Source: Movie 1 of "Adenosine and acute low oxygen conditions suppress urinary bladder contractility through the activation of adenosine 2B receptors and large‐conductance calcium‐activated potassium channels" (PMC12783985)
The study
The authors use pressurized whole mouse bladders ex vivo, and isolated bladder muscle cells, to test how adenosine signalling and acute low oxygen affect bladder smooth muscle activity.

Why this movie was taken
It illustrates the image analysis. The bladder is from a myh11-GCaMP6f mouse (calcium sensor in smooth muscle, brighter when calcium rises), filmed by widefield macroscope at 25.1 frames per second. Left: raw grey-scale fluorescence. Middle: extracted calcium events (green) and movement artefacts (blue, excluded from analysis). Right: prevalence map, accumulating the area and duration of calcium events at each point; both colour (spectrum) and height show the value. The clock runs from 0 to 14.42 s; the printed field of view appears to read 12.8 mm. No drug treatment is stated for this movie.

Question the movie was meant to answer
Where and when do calcium events occur over the visible bladder surface, how can they be separated from movement artefacts, and how does activity accumulate at each point?

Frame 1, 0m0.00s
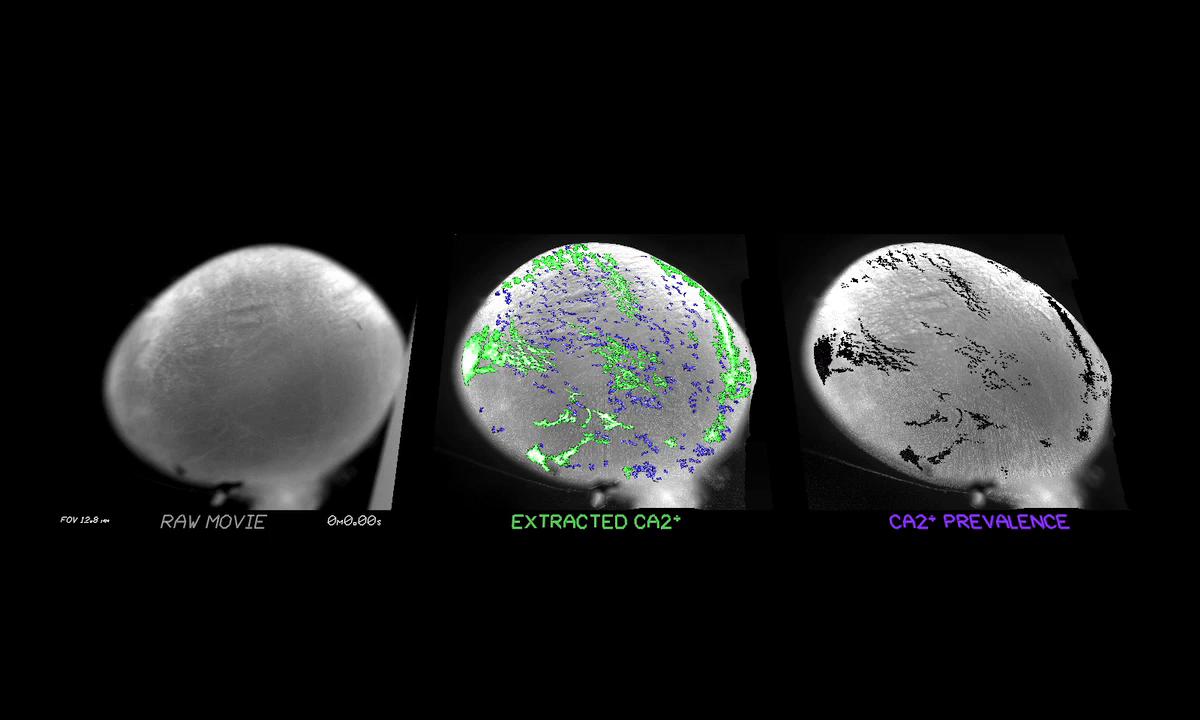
The mouse bladder is a hollow sac whose wall contains interlacing bundles of detrusor smooth muscle. In these cells, action potentials open L-type calcium channels, and the calcium that enters, with some release from internal stores, activates myosin and shortens the cell. Work on other bladders shows that excitation spreads easily along a bundle but less reliably between bundles, so a filling bladder makes small local contractions ("micromotions") rather than emptying. GCaMP6f, expressed under myh11, reports calcium in this muscle. The study asks how adenosine and low oxygen alter such activity; this movie, with no drug stated, shows how it is measured.

The bladder is distended and already active in several separate places: extracted calcium events lie along the flank, across the dome, in mid-wall and near the narrow attachment, probably the outlet. Many form parallel or branching streaks, as expected if cells fire together within bundles, while the wall between them stays quiet. Excitation is therefore patchy, not organ-wide. The many excluded movement artefacts suggest that the wall is also shifting, through contraction or passive stretch. The prevalence map holds only its first, lowest values, so it cannot yet distinguish repeatedly active sites from a single event.

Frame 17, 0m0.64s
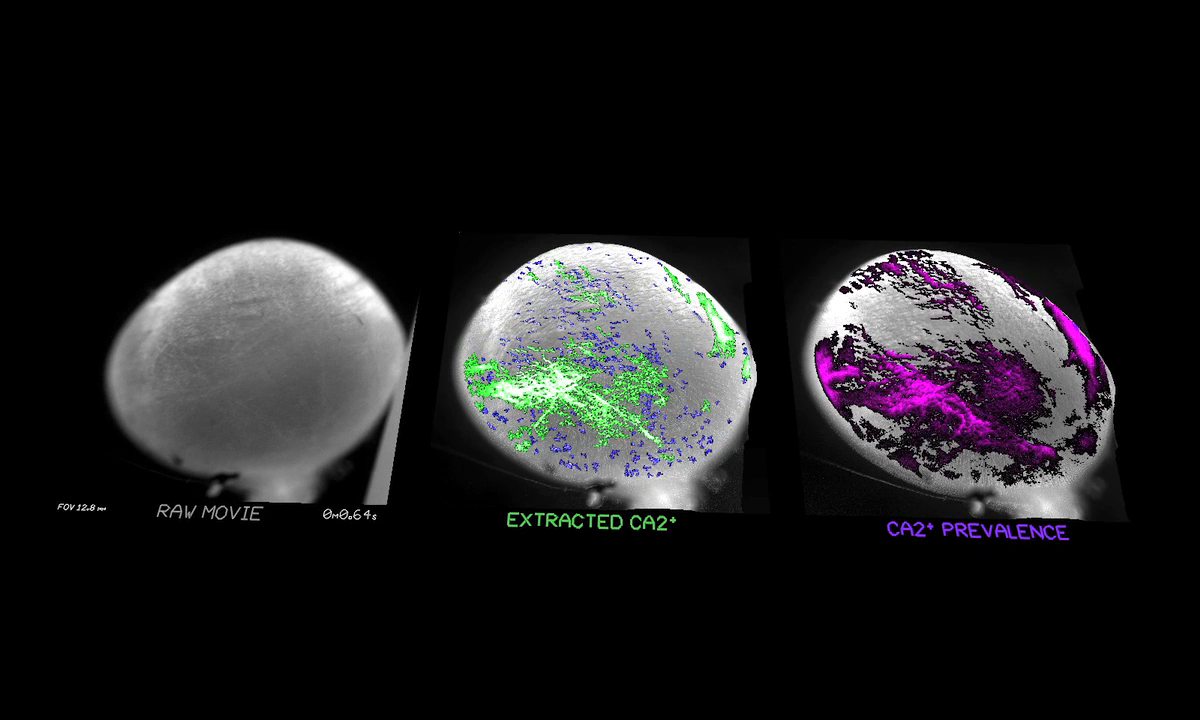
Neighbouring muscle bundles are being recruited into one larger calcium event across the mid-wall. Activity starts as thin branches below the middle of the bladder. At a junction of these branches GCaMP6f fluorescence climbs smoothly from about 0.25 s to a peak near 0.6 s, as expected if action potentials let calcium build up in many coupled cells. Muscle along a strand leading toward the outlet side, more than a millimetre away, brightens about a quarter of a second after the junction. That is several millimetres per second, far too fast for calcium diffusion, so electrical conduction through coupled cells is likely. Broadening toward the flank could be spread between bundles or near-simultaneous firing of separate ones.

A more diffuse patch beside the junction is detected, lost and detected again within half a second. Its brightness drops within a single 40 ms frame, together with quiet wall around it, which is faster than calcium is likely to fall; movement or a brightness step explains this better than repeated firing. Part of the strand also flickers in the detection in this way.

Dome activity thins while the opposite flank stays active, so regions still behave semi-independently. The prevalence map, which can only add, ranks the junction and both flanks above the diffuse patch. No emptying contraction is visible.

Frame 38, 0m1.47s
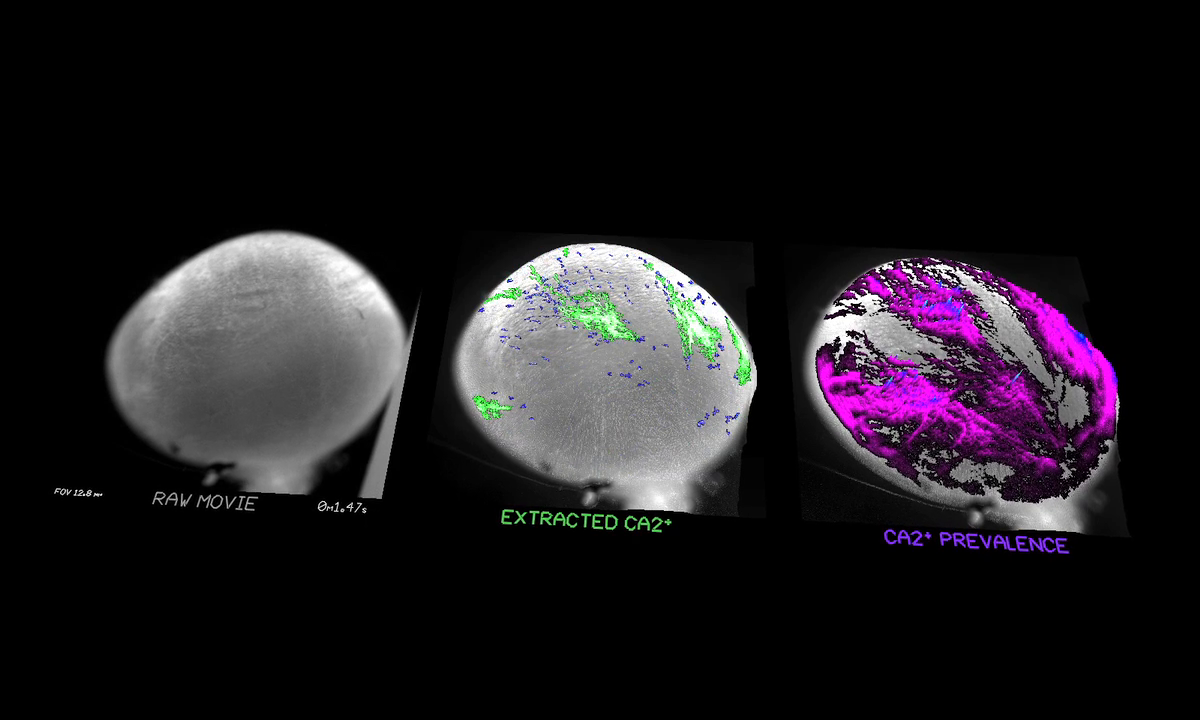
The mid-wall event is ending while bundles at the dome and on the opposite flank stay active, so the focus of activity shifts across the organ. The event first finishes its run outward: fluorescence at the near-flank end peaks at about 0.85 s, a quarter of a second after the mid-wall junction and some 2–3 mm away. Meanwhile the broad mid-wall region breaks into its branching strands. Detection re-broadens for a frame or two at 0.96 s, but a brightness step across the lower wall follows at once, so this need not be new firing. By 1.04 s only fragments remain, and by 1.47 s just a small patch persists on the near flank. Calcium there has fallen below detection, probably because action potentials stop and pumps return calcium to the stores or expel it.

The dome, sparse at 0.64 s, fills into a compact patch, and activity on the opposite flank broadens inward. No continuous wave links the fading mid-wall to the dome, so separate pacemaking or local triggering is more likely than simple propagation. Dome activity lasts over half a second, which suggests repeated or staggered firing among its cells. The dome now joins the mid-wall junction and opposite flank in reaching higher prevalence. No whole-organ contraction is obvious.

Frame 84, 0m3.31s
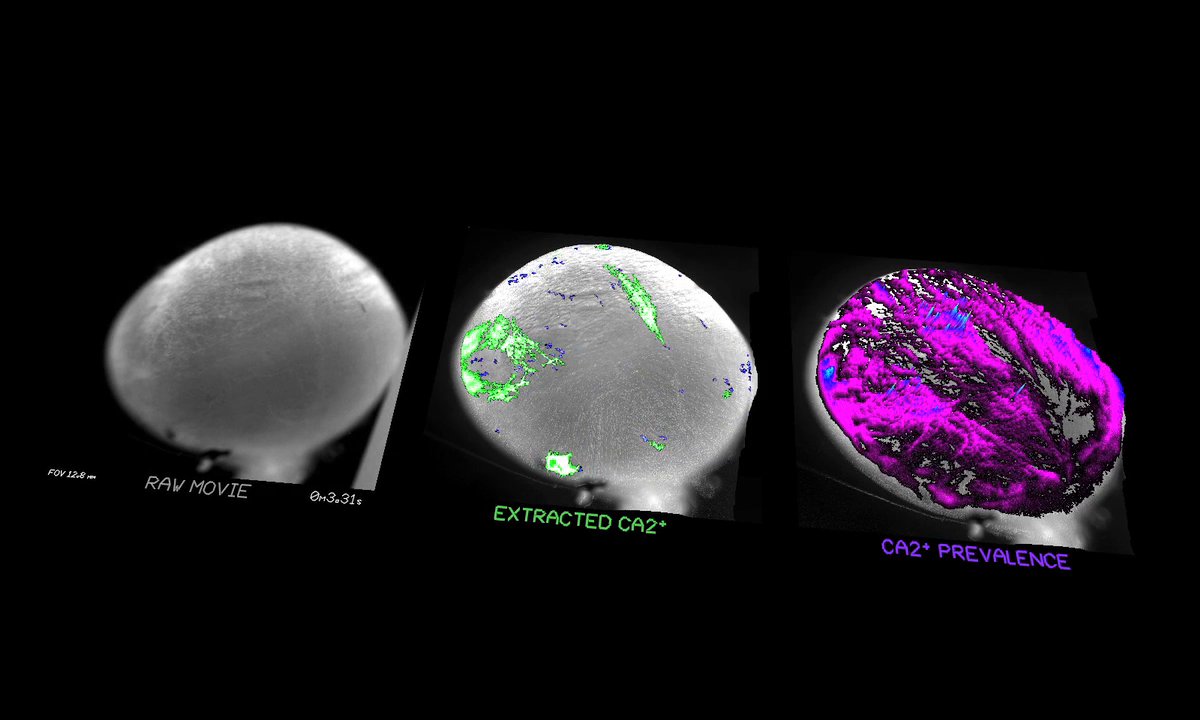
Excitation is now moving between neighbouring regions more slowly than it ran through the mid-wall. Dome activity extends to the upper near flank by 1.79 s, then thins. The flank activity shifts downward over the next second, growing from about 2.5 s into a large patch on the mid-flank. That slow, stepwise shift suits bundles being recruited one after another, through weak coupling or perhaps local stretch, better than fast conduction along one bundle.

By 3.31 s active muscle encloses a quieter centre. Two arms, one along the outer margin and one further in, grow around this spot and close the ring, while its middle is hardly detected as active during the event. Excitation therefore seems to pass around it rather than spread outward from it. Its cells may be less excitable or poorly coupled at this moment; the few movement artefacts inside could hide only a small part.

The oblique bundles beside the dome remain active throughout, narrowing and then lengthening again, probably through repeated or staggered firing. Muscle near the outlet fires intermittently, ending with a compact event. The prevalence map fills previously silent wall and gains a new peak on the near flank, so the quiet areas were mostly excitable muscle that had not yet fired.

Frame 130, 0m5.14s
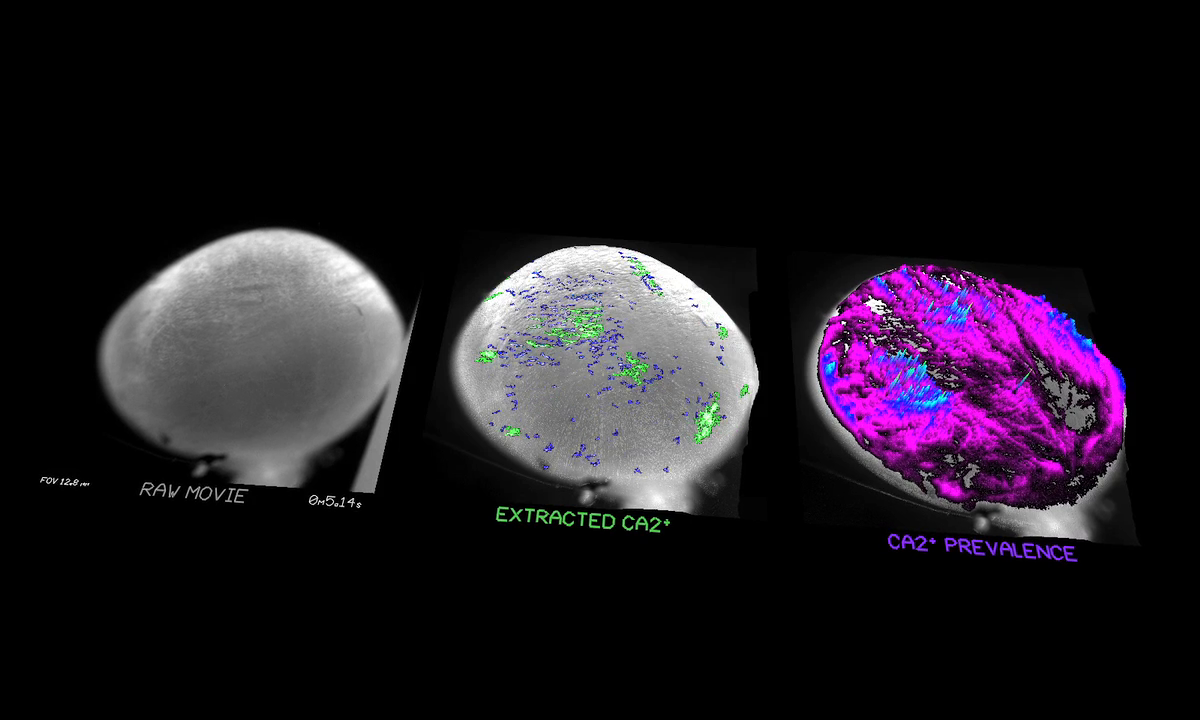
The near-flank event has become a travelling one: from 3.31 s, excitation moves from the flank across more than half of the visible wall in about 1.3 s, roughly 5 mm/s. The ring opens as its flank side quiets, and activity moves inward. It forms a compact mid-wall patch by about 4.2 s, then runs as thin branches that reach the opposite lower flank by about 4.6 s, where a small patch remains at 5.14 s. Activity dies out behind this front, so each region fires only briefly, but the hollow on the flank stays empty as the front leaves, in keeping with muscle that was bypassed. The jumps between patches and strands suggest bundle-to-bundle relay, probably electrical, though stretch from contracting neighbours could help.

The dome and opposite upper flank fire separately at 3.90 s, so excitation still has several sources. Movement artefacts multiply over the mid-wall after the calcium peak, as expected if force lags calcium; the streaky event among them at 5.14 s may therefore be partly motion. Prevalence rises most at the mid-wall near the flank, showing repeated use, while one patch on the opposite side stays largely silent.

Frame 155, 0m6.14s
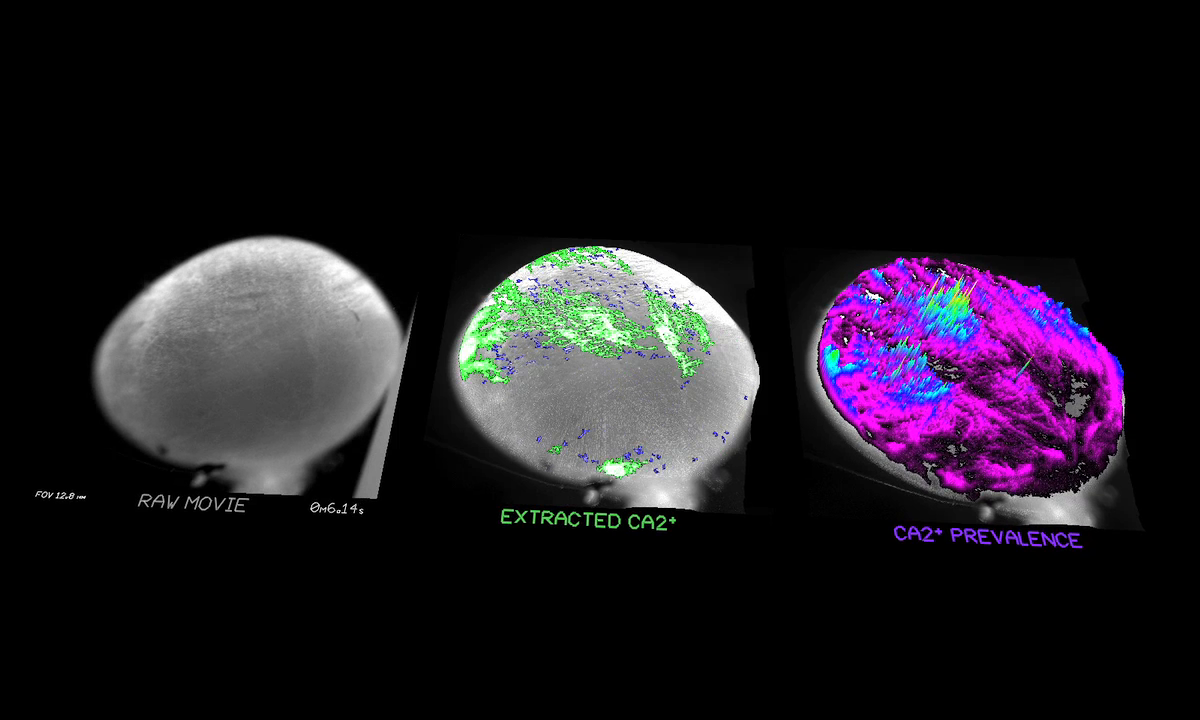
Several upper-wall regions are now firing together, making the broadest event so far. The streaky patch that I suggested might be partly motion persists and grows as artefacts thin out around it, so much of it is probably genuine calcium. The near flank builds from its own small patch by 5.46 s, and the oblique bundles beside the dome lengthen toward mid-wall by 5.82 s, then widen. By 6.14 s, activity almost bridges all three, with a separate band on the dome. This looks like converging sources rather than one wave, although coupling or shared stretch could help synchronise them.

The lower mid-wall, crossed by the previous event, stays largely quiet, either because its cells are refractory or because excitation did not reach them. Muscle near the outlet fires intermittently and separately.

Prevalence climbs to its highest level in the upper wall while the mid-wall peak barely changes, so sustained firing has shifted the most active site. No whole-organ contraction is evident.

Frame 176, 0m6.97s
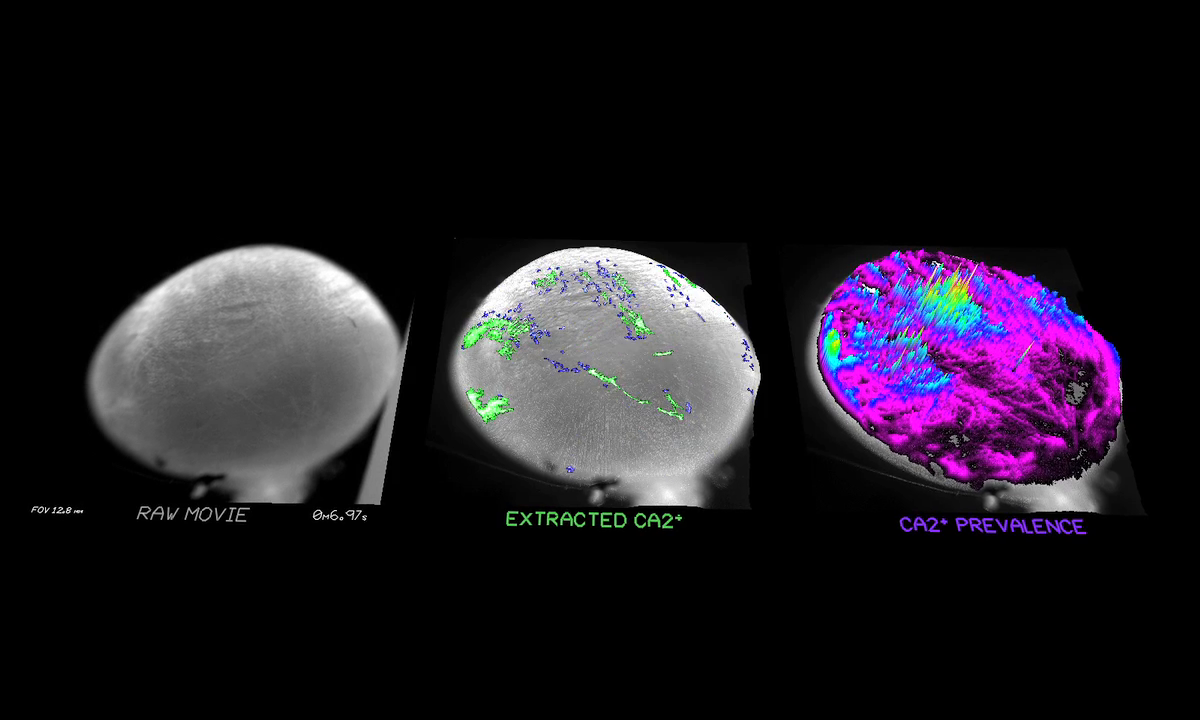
The upper-wall bundles briefly merge into one event, then switch off in sequence, and the wall they pull on moves. The streaky patch joins the oblique bundles by 6.29 s, and activity concentrates on that side as its near-flank part thins. By 6.69 s a compact patch remains, and by 6.97 s only fragments. The near-flank margin is drawn inward by roughly 0.1 mm, furthest at about 6.4–6.9 s, some half a second after calcium there peaked. Fine ridges are slightly clearer across the upper wall and artefacts persist there. Local muscle has therefore probably shortened, with force lagging calcium.

Meanwhile, thin strands carry excitation obliquely into the mid-wall that was quiet at 6.14 s. One advances toward the opposite lower flank over about 0.3 s while its rear quiets and leaves movement artefacts. This suggests an action potential travelling along a bundle, and shows that some of these cells are excitable again. A separate patch grows on the lower near flank from 6.69 s, possibly triggered by stretch or its own pacemaking.

Prevalence spreads from the upper-wall peak toward the oblique bundles and rises on the near flank. The silent opposite patch shrinks only slightly.

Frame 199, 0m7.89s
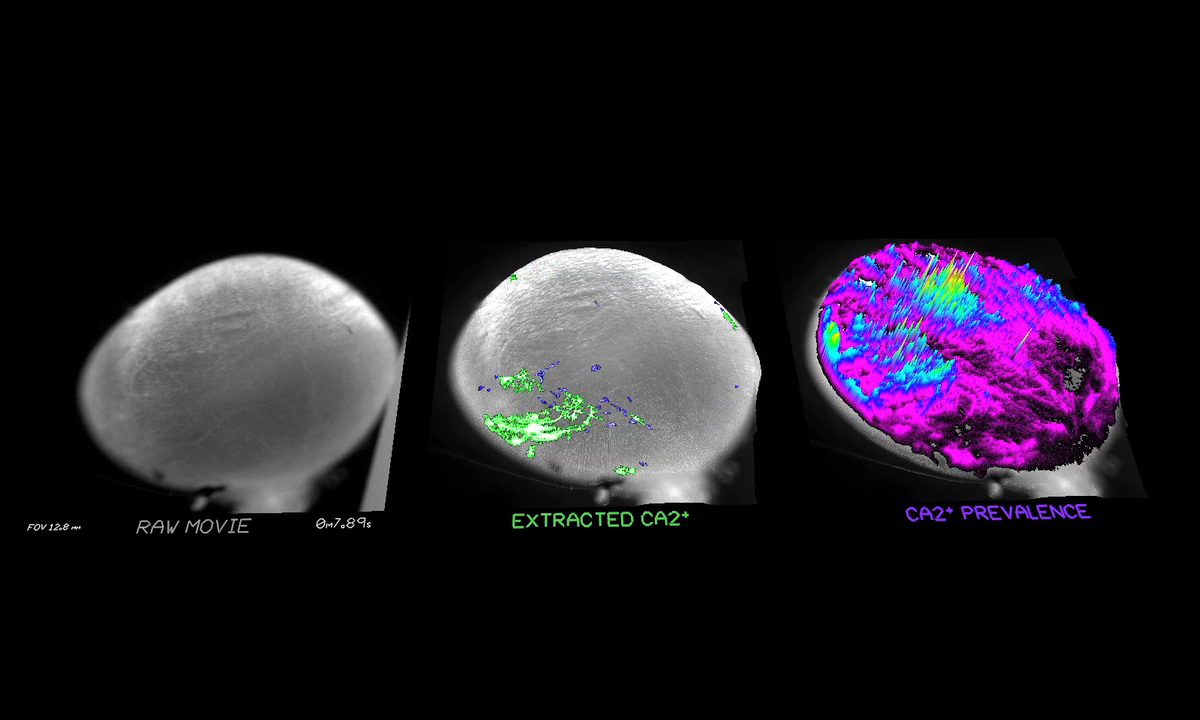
Excitation has moved from the upper wall to the lower near flank, where separate sources fuse into one event. Upper-wall calcium falls below detection by 7.13 s and most artefacts there clear by 7.29 s. The near-flank margin, drawn inward during the previous event, eases outward from about 7 to 8 s, so relaxation outlasts detectable calcium in the upper flank. The lower near-flank patch extends inward while mid-wall branches fire independently, and by 7.29 s they form one band, suggesting that bundles join from both ends.

The band thickens and sends a fine branch further into the mid-wall by 7.41 s. It then splits into two limbs, and the strongest activity shifts toward the outlet side by 7.89 s. This sideways shift is slower than the lengthwise joining, fitting easy conduction along bundles and delayed relay between them.

Brief events on the dome and opposite flank look separate, though motion at the bladder's edge could contribute. Prevalence rises again at the near mid-wall, a repeatedly used site, while the opposite patch stays silent.

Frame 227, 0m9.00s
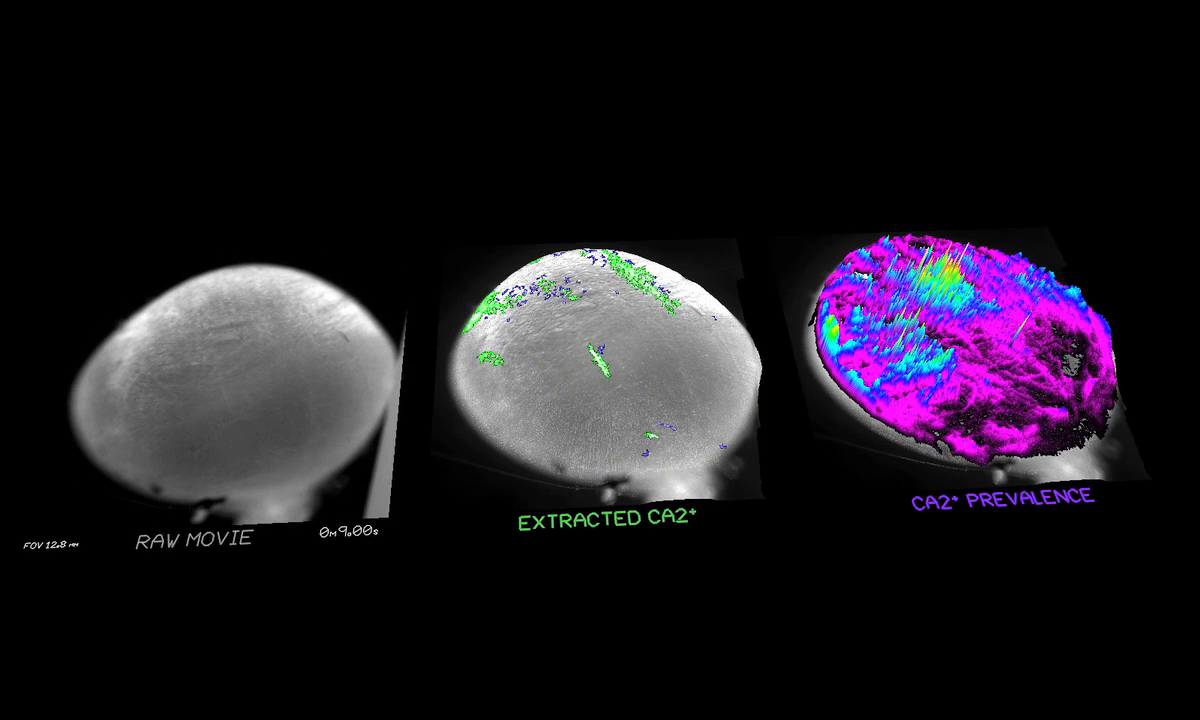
The lower near-flank event ends and the bladder passes through a brief lull before upper-wall bundles fire again. Activity withdraws from mid-wall toward the flank's outer margin by 8.25 s and is gone by 8.45 s; artefacts linger where the mid-wall limbs had been active, fitting contraction or relaxation that outlasts detectable calcium. The opposite upper flank and muscle near the outlet fire separately meanwhile, so the quiet is not organ-wide.

From 8.65 to 9.00 s, the oblique dome bundles build into a long band while the upper near flank lights up apart from it. This wall had fallen silent around 7.13 s, so it became excitable again within two seconds; separate sources, or shared stretch, probably restart it.

A short mid-wall strand fires at 8.45–8.65 s, drops out, then returns in the same place, suggesting repeated firing confined to one bundle, although detection could have lapsed. Prevalence barely rises beyond small local gains, and the opposite patch stays silent.

